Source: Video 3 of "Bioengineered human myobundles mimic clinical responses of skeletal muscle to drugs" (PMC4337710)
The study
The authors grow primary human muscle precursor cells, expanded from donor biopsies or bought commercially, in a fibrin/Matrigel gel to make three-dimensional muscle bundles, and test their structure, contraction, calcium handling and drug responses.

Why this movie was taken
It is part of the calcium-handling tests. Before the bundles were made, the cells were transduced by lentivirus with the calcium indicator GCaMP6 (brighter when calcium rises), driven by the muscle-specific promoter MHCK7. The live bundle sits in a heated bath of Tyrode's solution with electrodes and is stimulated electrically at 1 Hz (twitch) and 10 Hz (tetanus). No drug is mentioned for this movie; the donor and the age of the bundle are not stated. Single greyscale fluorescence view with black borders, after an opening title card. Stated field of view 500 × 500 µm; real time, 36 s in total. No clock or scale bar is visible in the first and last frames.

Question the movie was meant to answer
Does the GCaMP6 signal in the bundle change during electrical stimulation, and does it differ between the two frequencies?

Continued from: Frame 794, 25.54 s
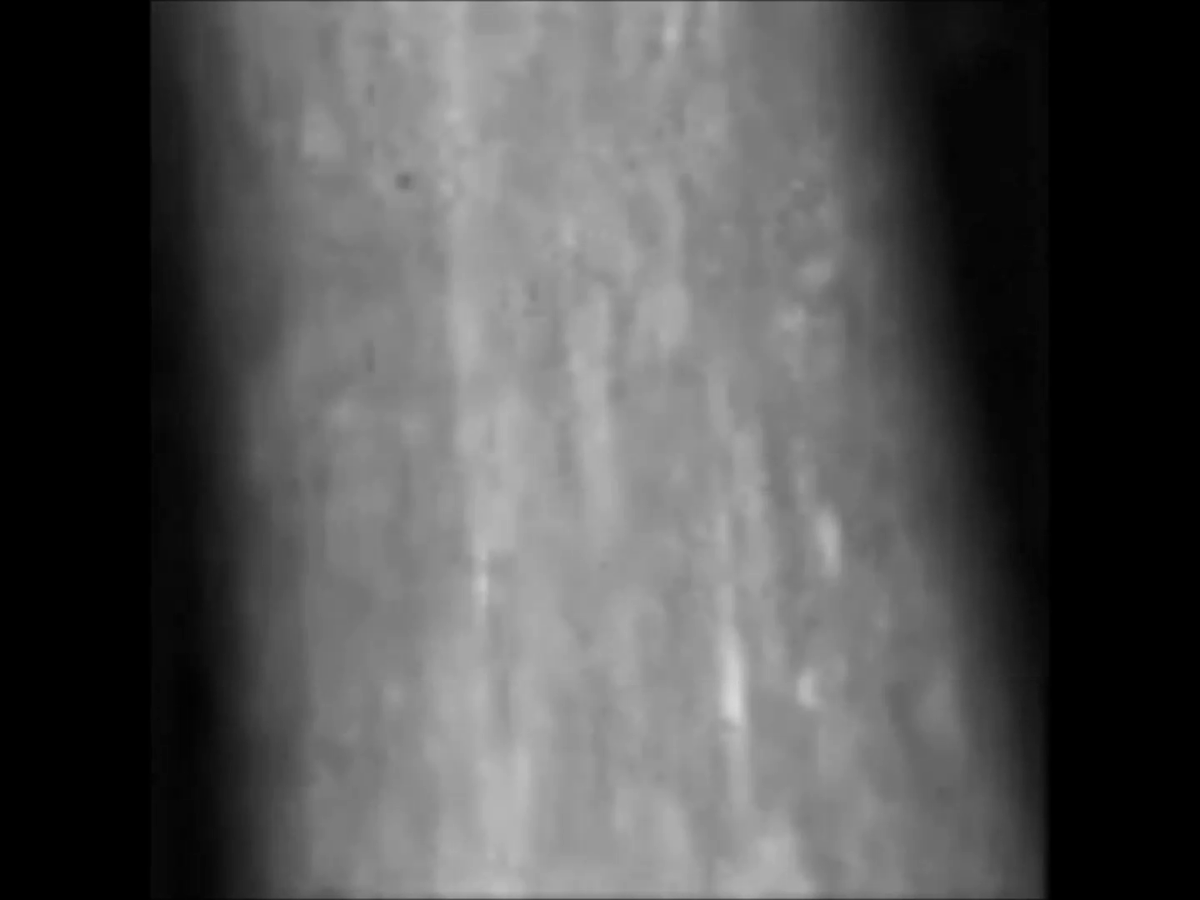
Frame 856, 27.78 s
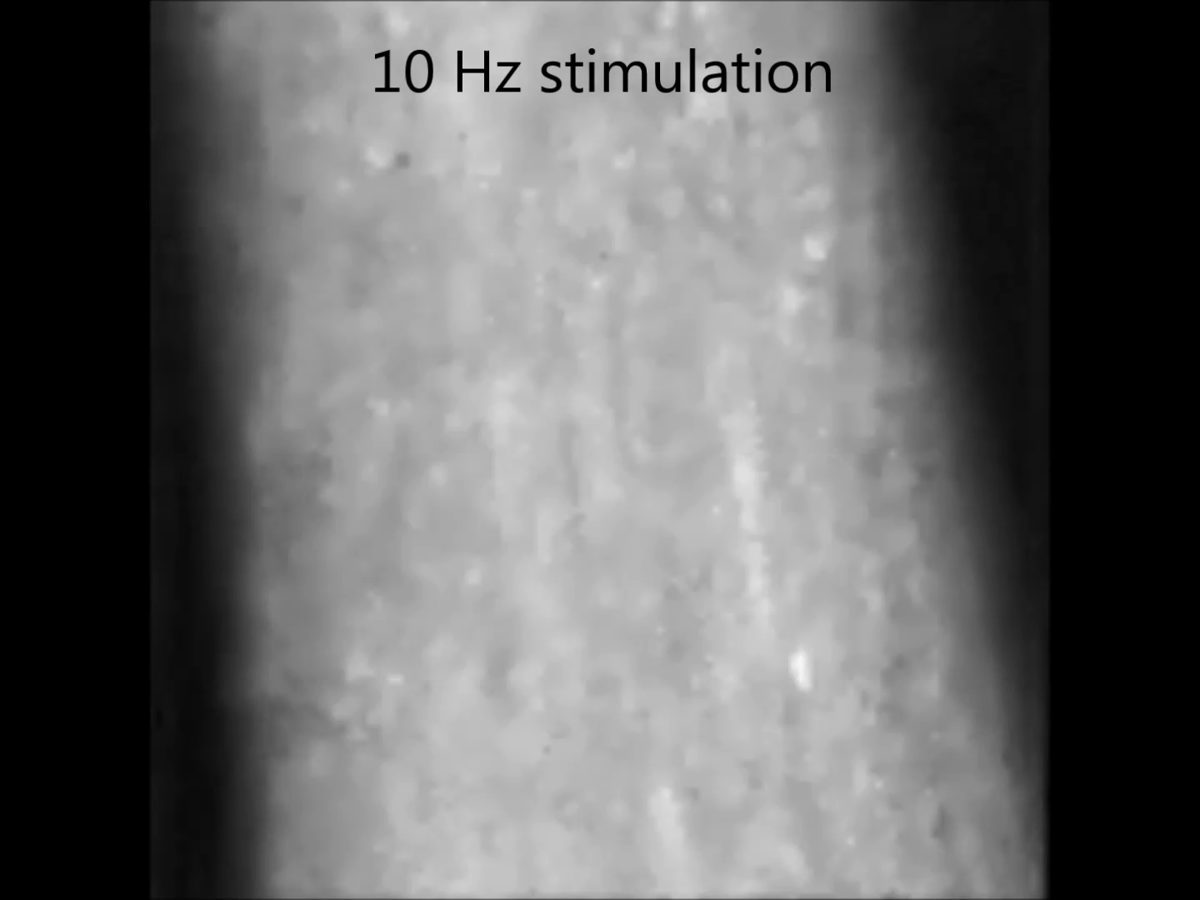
The myotubes seem to be unpaced at the start of the 10 Hz recording, and the bundle may only now be starting to answer. The higher GCaMP6 level from 25.6 s cannot be called a release, because a cut brings in a separate recording of much the same part of the bundle, with even the empty surroundings brighter.

From then to about 27.7 s the overall signal stays nearly level and unsaturated, without the tissue-wide transients seen at 1 Hz, and the tissue does not move. Beneath that level, single myotubes keep firing. A broad central strip brightens at about 25.95, 26.33, 26.87 and 27.4 s, roughly every half second. The slender myotube near one margin brightens along its length at about 26.3, 26.6, 27.2 and 27.7 s. These separate rhythms fit spontaneous release on an unpaced baseline, not a fused tetanic plateau, so the 10 Hz caption probably precedes the pulses.

By 27.78 s the whole bundle has brightened together by about a tenth. This probably marks the first pulse-driven RyR1 releases, but summation cannot yet be judged.

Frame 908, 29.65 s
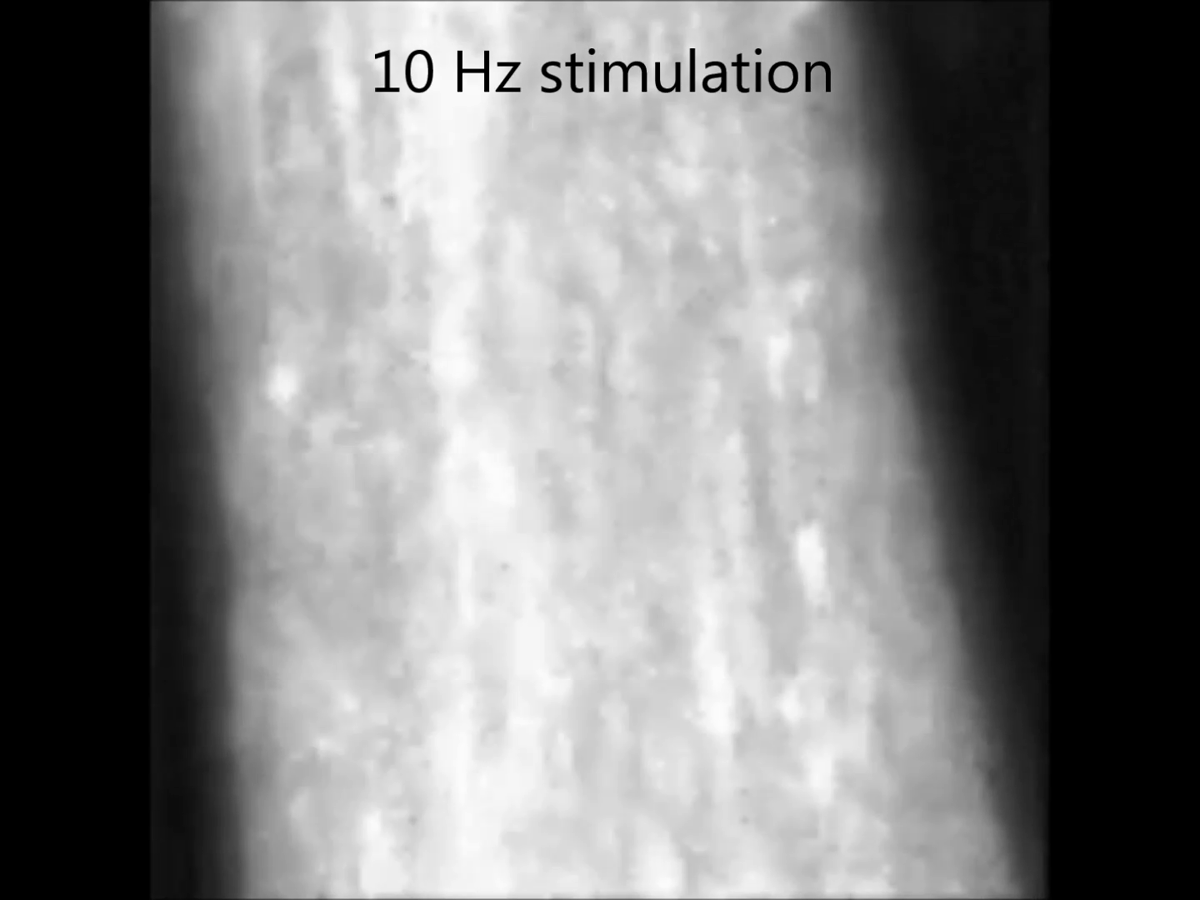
The myotubes answer 10 Hz with one sustained calcium elevation instead of separate transients, as expected when each RyR1 release arrives before SERCA and buffers have cleared the last. The core saturates by 27.88 s, supporting the idea that 27.78 s caught the onset, and stays saturated for about 1.5 s, whereas each 1 Hz transient fell steeply within a few tenths of a second. The saturated width keeps spreading, from about 290 µm at 27.88 s to about 400 µm by 28.4 s. Twitches peaked within about 0.1 s, so this slower climb suggests that later pulses add to the first. Saturation hides any ripple and the true plateau height in the core, and GCaMP6's unbinding probably adds to the fusion.

Clearance begins at about 29.05 s at the thinner margins and reaches the core by about 29.4 s. By 29.65 s individual fibres reappear, still above the 27.78 s level, with some long strips brightest. The train has probably ended, although the caption remains.

Landmarks are then some 25 µm along the fibre axis from their place before the train, farther than in any twitch, as expected of a fused contraction; force is not measured here. Part of the spread at one margin could be sideways movement.

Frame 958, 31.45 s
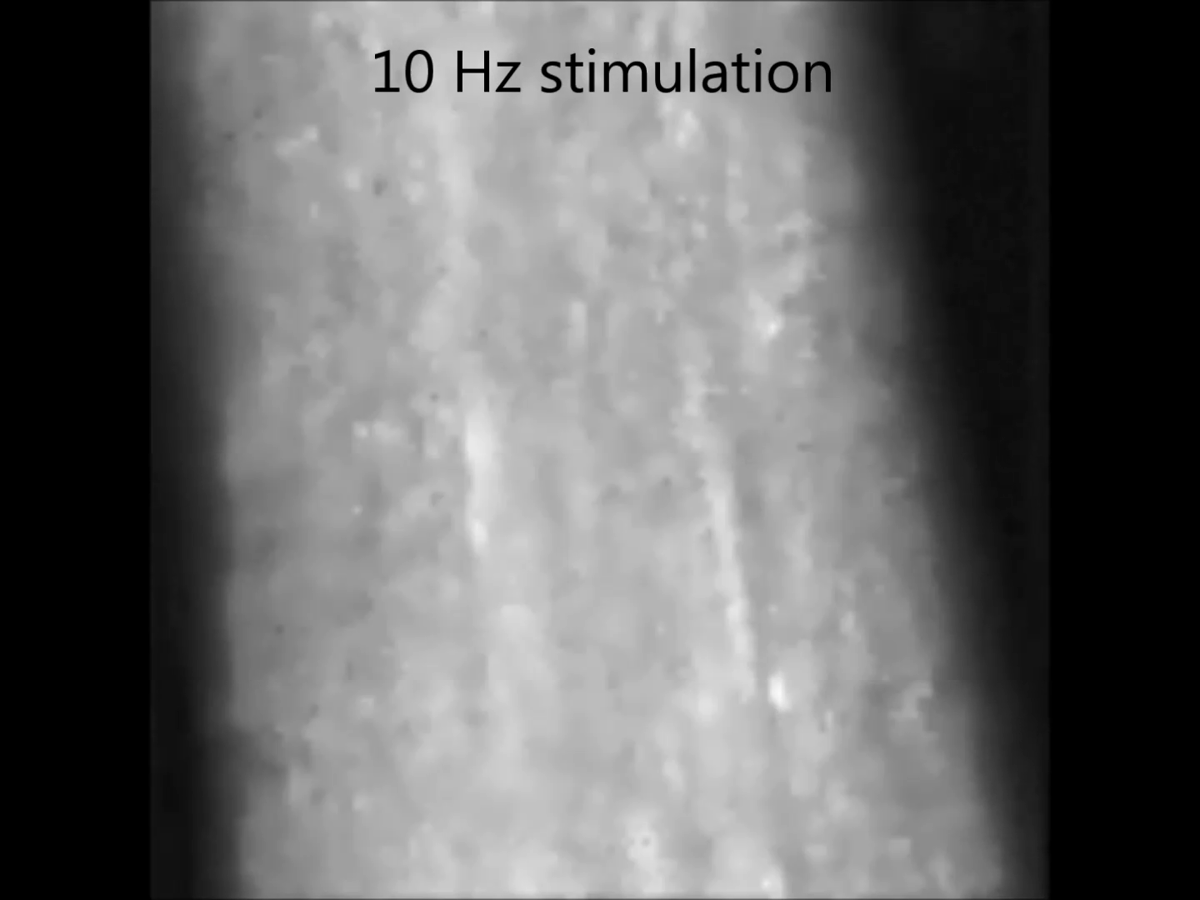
The myotubes clear the calcium left by the 10 Hz train and return to a low, unsaturated level, slightly below where they started, so the fused elevation is reversible. GCaMP6 falls most between 29.65 and 29.94 s, then more slowly through 31.35 s, as expected when SERCA refills the stores after pulses stop. This supports the train having ended before 29.65 s. The contraction reverses less fully: landmarks slide back by only about half and are still some 15 µm from their pre-train place at 31.35 s, so either relaxation has a slow component or the bundle has slipped or stretched.

Spontaneous firing resumes within half a second or so. The slender myotube near one margin stands out at about 29.9, 30.4, 30.8 and 31.3 s, and a broad central strip at about 30.0, 30.55 and 31.0 s. Repeats this soon suggest that stores were not exhausted.

A short central strip is already bright at 31.20 s. At 31.45 s it and the slender myotube are bright, and now the surrounding tissue rises modestly too, as at 27.78 s. A second train may be starting, but a sustained, tissue-wide rise is needed to confirm it.

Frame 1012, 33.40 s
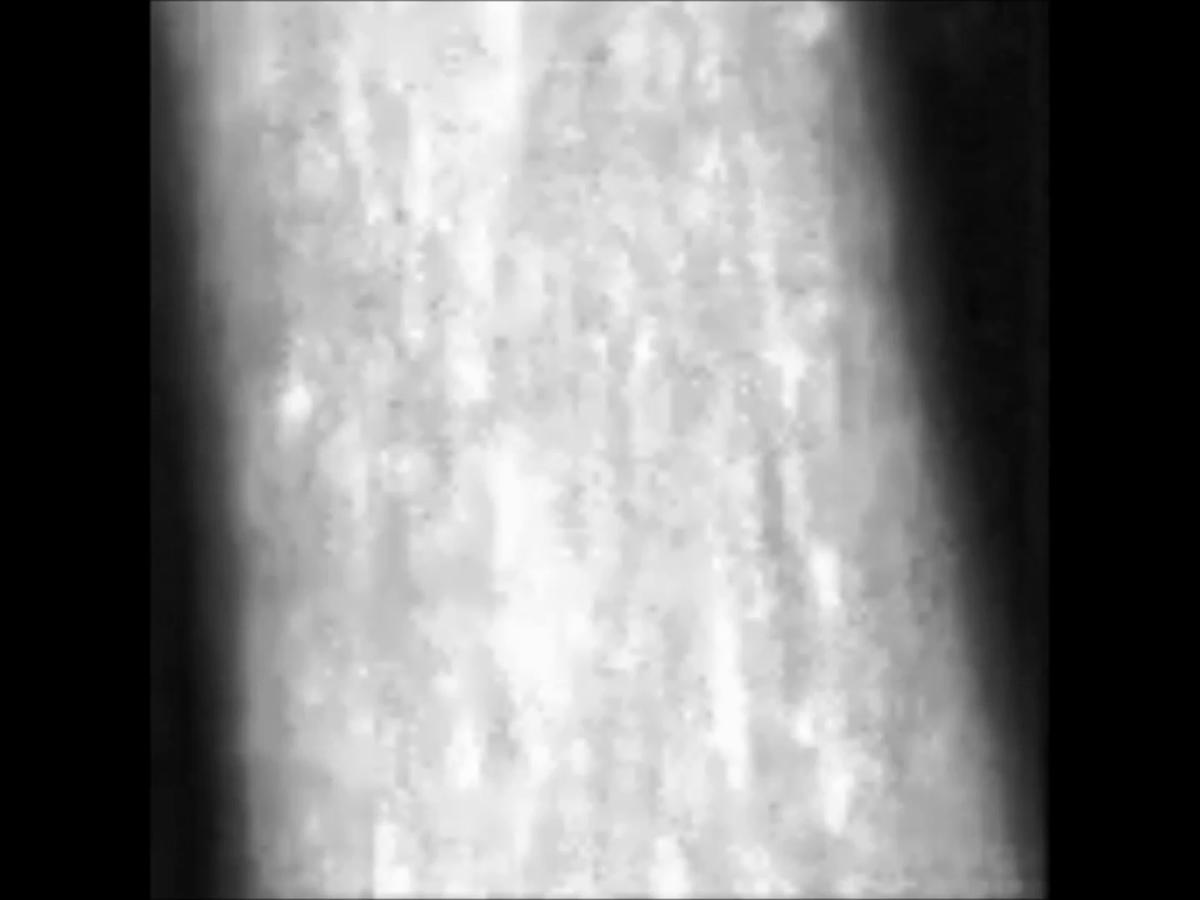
The myotubes fire a second fused calcium release, confirming that 31.45 s caught its onset and showing that the tetanic response repeats. GCaMP6 saturates the bundle within about 0.07 s, by 31.49 s, and its margins stay at their plateau until about 32.9 s. That is about 1.4 s, slightly longer than the first train's 1.2 s, so a little over two seconds of rest was enough for the stores to sustain another full elevation; saturation still hides whether the two peaks were equal. The margins recover from 32.9 s, and fibres reappear by 33.40 s.

At 33.40 s calcium remains well above its pre-train level, with some long strips brightest, so clearance is incomplete and probably uneven between fibres, unless these strips simply hold more indicator. Small landmarks are still displaced by about 20 µm along the fibre axis compared with 31.45 s, suggesting that the contraction has not fully relaxed.

During the plateau both margins shift slightly the same way, so the earlier margin movement was probably at least partly sideways displacement rather than thickening.

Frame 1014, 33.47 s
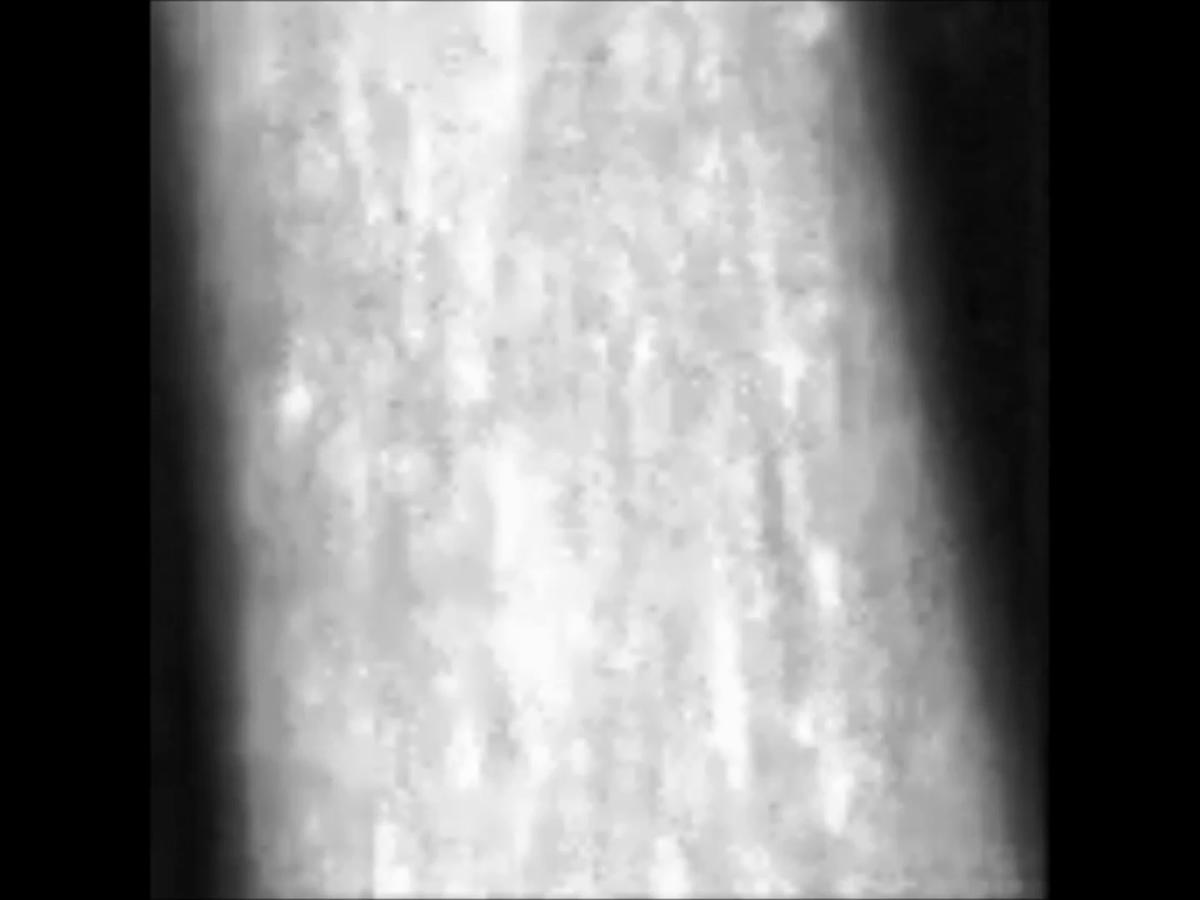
The myotubes are in the middle of clearing the second tetanic release, and calcium is falling fast even over these 0.07 s. GCaMP6 in the core drops from about 240 brightness units at 33.37 s, close to saturation, to 221 at 33.44 s and 210 at 33.51 s, against about 160 before the train. Roughly a third or more of the remaining excess is therefore lost in 0.14 s, a minimum because the first value is partly clipped. That speed fits SERCA uptake and other calcium buffers, with GCaMP6's own unbinding slowing the readout somewhat.

The same long strips remain brightest as the tissue dims around them. They could be clearing more slowly or simply hold more indicator.

Landmarks are also sliding back along the fibre axis, so the contraction is relaxing as calcium falls. Whether the second release clears as completely as the first cannot yet be judged, because the signal is still well above its low, unsaturated level.

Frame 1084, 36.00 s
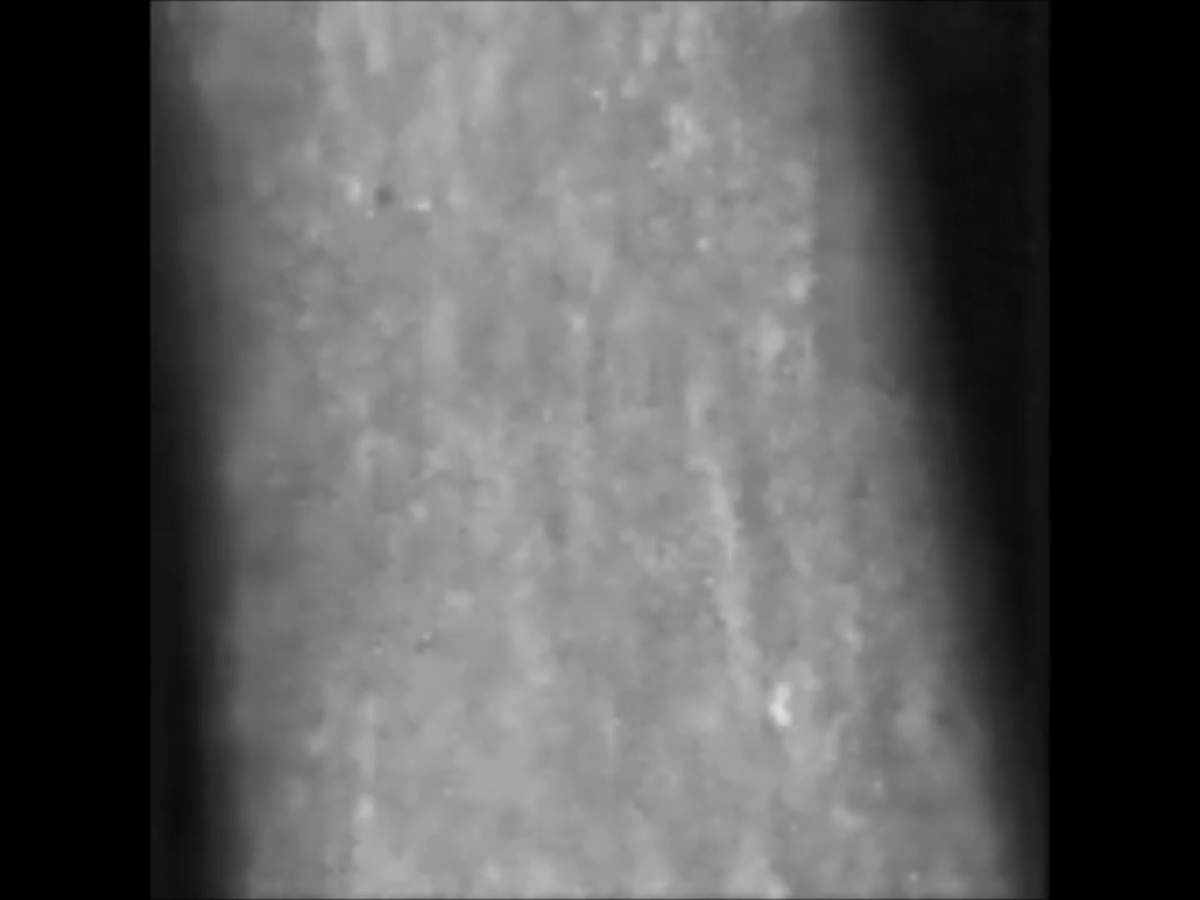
The myotubes clear the second 10 Hz release as completely as the first, so the fused calcium elevation is reversible each time. Most of the remaining GCaMP6 signal is lost between 33.47 and 33.91 s, followed by a slower decline to a low, nearly level signal by about 34.7 s, as SERCA and buffers clear calcium while GCaMP6's unbinding slows the readout.

The slender myotube near one margin again fires on its own, at about 34.0, 34.5, 35.1, 35.4 and 35.9 s, roughly every 0.4–0.5 s, with faint phases between. It does so while overall calcium stays low, so rhythmic spontaneous release resumes after tetanus as it did before. A compact spot near its end stays bright throughout, more likely concentrated indicator than repeated release.

Position recovers less well than calcium: at 36.00 s landmarks still lie roughly 20 µm along the fibre axis from where they stood before the first train. Slow relaxation, or creep of the bundle at its attachments, could explain this.

Overall, this bundle gives separate transients at 1 Hz and sustained elevations at 10 Hz, although saturation prevents comparing their peaks.

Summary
Human myotubes in this bundle release stored calcium, clear it and release it again, with GCaMP6 reporting each cycle. In skeletal muscle generally, depolarisation acts through Cav1.1 to open RyR1, and SERCA then refills the store; the movie shows only the calcium signal and movement.

Unstimulated (about 4.7–15.0 s), individual myotubes flare along their visible length within about 0.07 s, each at its own rate: one about every 1.03 s, another every 0.48 s, a third roughly every 0.7–0.8 s. In the 1 Hz recording, the whole tissue releases calcium together ten times from 15.58 to 24.96 s, about 1.04 s apart. Each rise takes about 0.07 s, and each fall is steep and then slow, to a low level that does not build up. Landmarks move about 15 µm along the fibre axis with each twitch, peaking 0.1–0.2 s after calcium rises and returning by about 0.45 s. Between pulses, single strips flare again.

After a cut and an unpaced stretch in which single myotubes keep firing, calcium rises at 27.8 s under the 10 Hz caption. The core saturates by 27.88 s, the margins start to fall at about 29.05 s, and the signal is low by about 30.6 s. A second, slightly longer train runs from 31.4 to about 32.9 s and clears by about 34.7 s. Landmarks do not fully return after either train.

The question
Yes: the GCaMP6 signal changes with stimulation, and its time course differs between frequencies. At 1 Hz it rises across the tissue and falls nearly back before the next pulse (low at 16.56 s, flooded by 16.85 s, low at 17.39 s, flooded at 17.68 s). At 10 Hz it stays high for over a second (27.88–29.04 s and 31.49–32.9 s), then clears.

The movie answers this clearly for timing but only partly for size. Saturation hides the core's peaks and any 10 Hz ripple. At the less bright margins the signal keeps climbing for about 0.4 s into the first train, whereas twitches peak within about 0.1 s, which suggests that releases add up. The two recordings differ in background brightness, and the tissue moves, so this is not proof of a larger peak. In bundles grown from human stem cells, GCaMP6 amplitude does increase with stimulus frequency (PMC5760720). GCaMP6's calcium unbinding may add to the fusion. Pulses are not marked, and only one short example of each condition is shown.

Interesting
1. Myotubes beat spontaneously with steady, differing periods (4.9–14.9 s), and do so again before and after the tetani. Whole-length flares within one frame are far too fast for an ordinary calcium wave, so spontaneous action potentials are likely; cultured rat myotubes fire them (PMC5095645). I am confident of the rhythms, fairly confident of the cause. One myotube's 1.03 s period lies close to the pacing interval, but its neighbours do not share it. Tetrodotoxin, which blocks sodium-channel action potentials, and dantrolene, which inhibits RyR1, could test this.

2. Slender strips near one margin flare about 0.75–0.95 s after most 1 Hz pulses (for example 17.4, 18.4, 21.6 and 22.6 s), when the tissue has already stopped moving, so a return to focus is unlikely. Each pulse may reset their own rhythm. Confidence is good for the flares, moderate for resetting. Varying the pulse interval would test it.

3. After each tetanus calcium returns to its low level, but landmarks stay displaced, by about 15 µm before the second train and about 20 µm at the end. This could be slow relaxation or creep at the attachments. Confidence is good for the displacement, low for the cause. Recording force and position for longer, with and without a myosin inhibitor, would separate these.

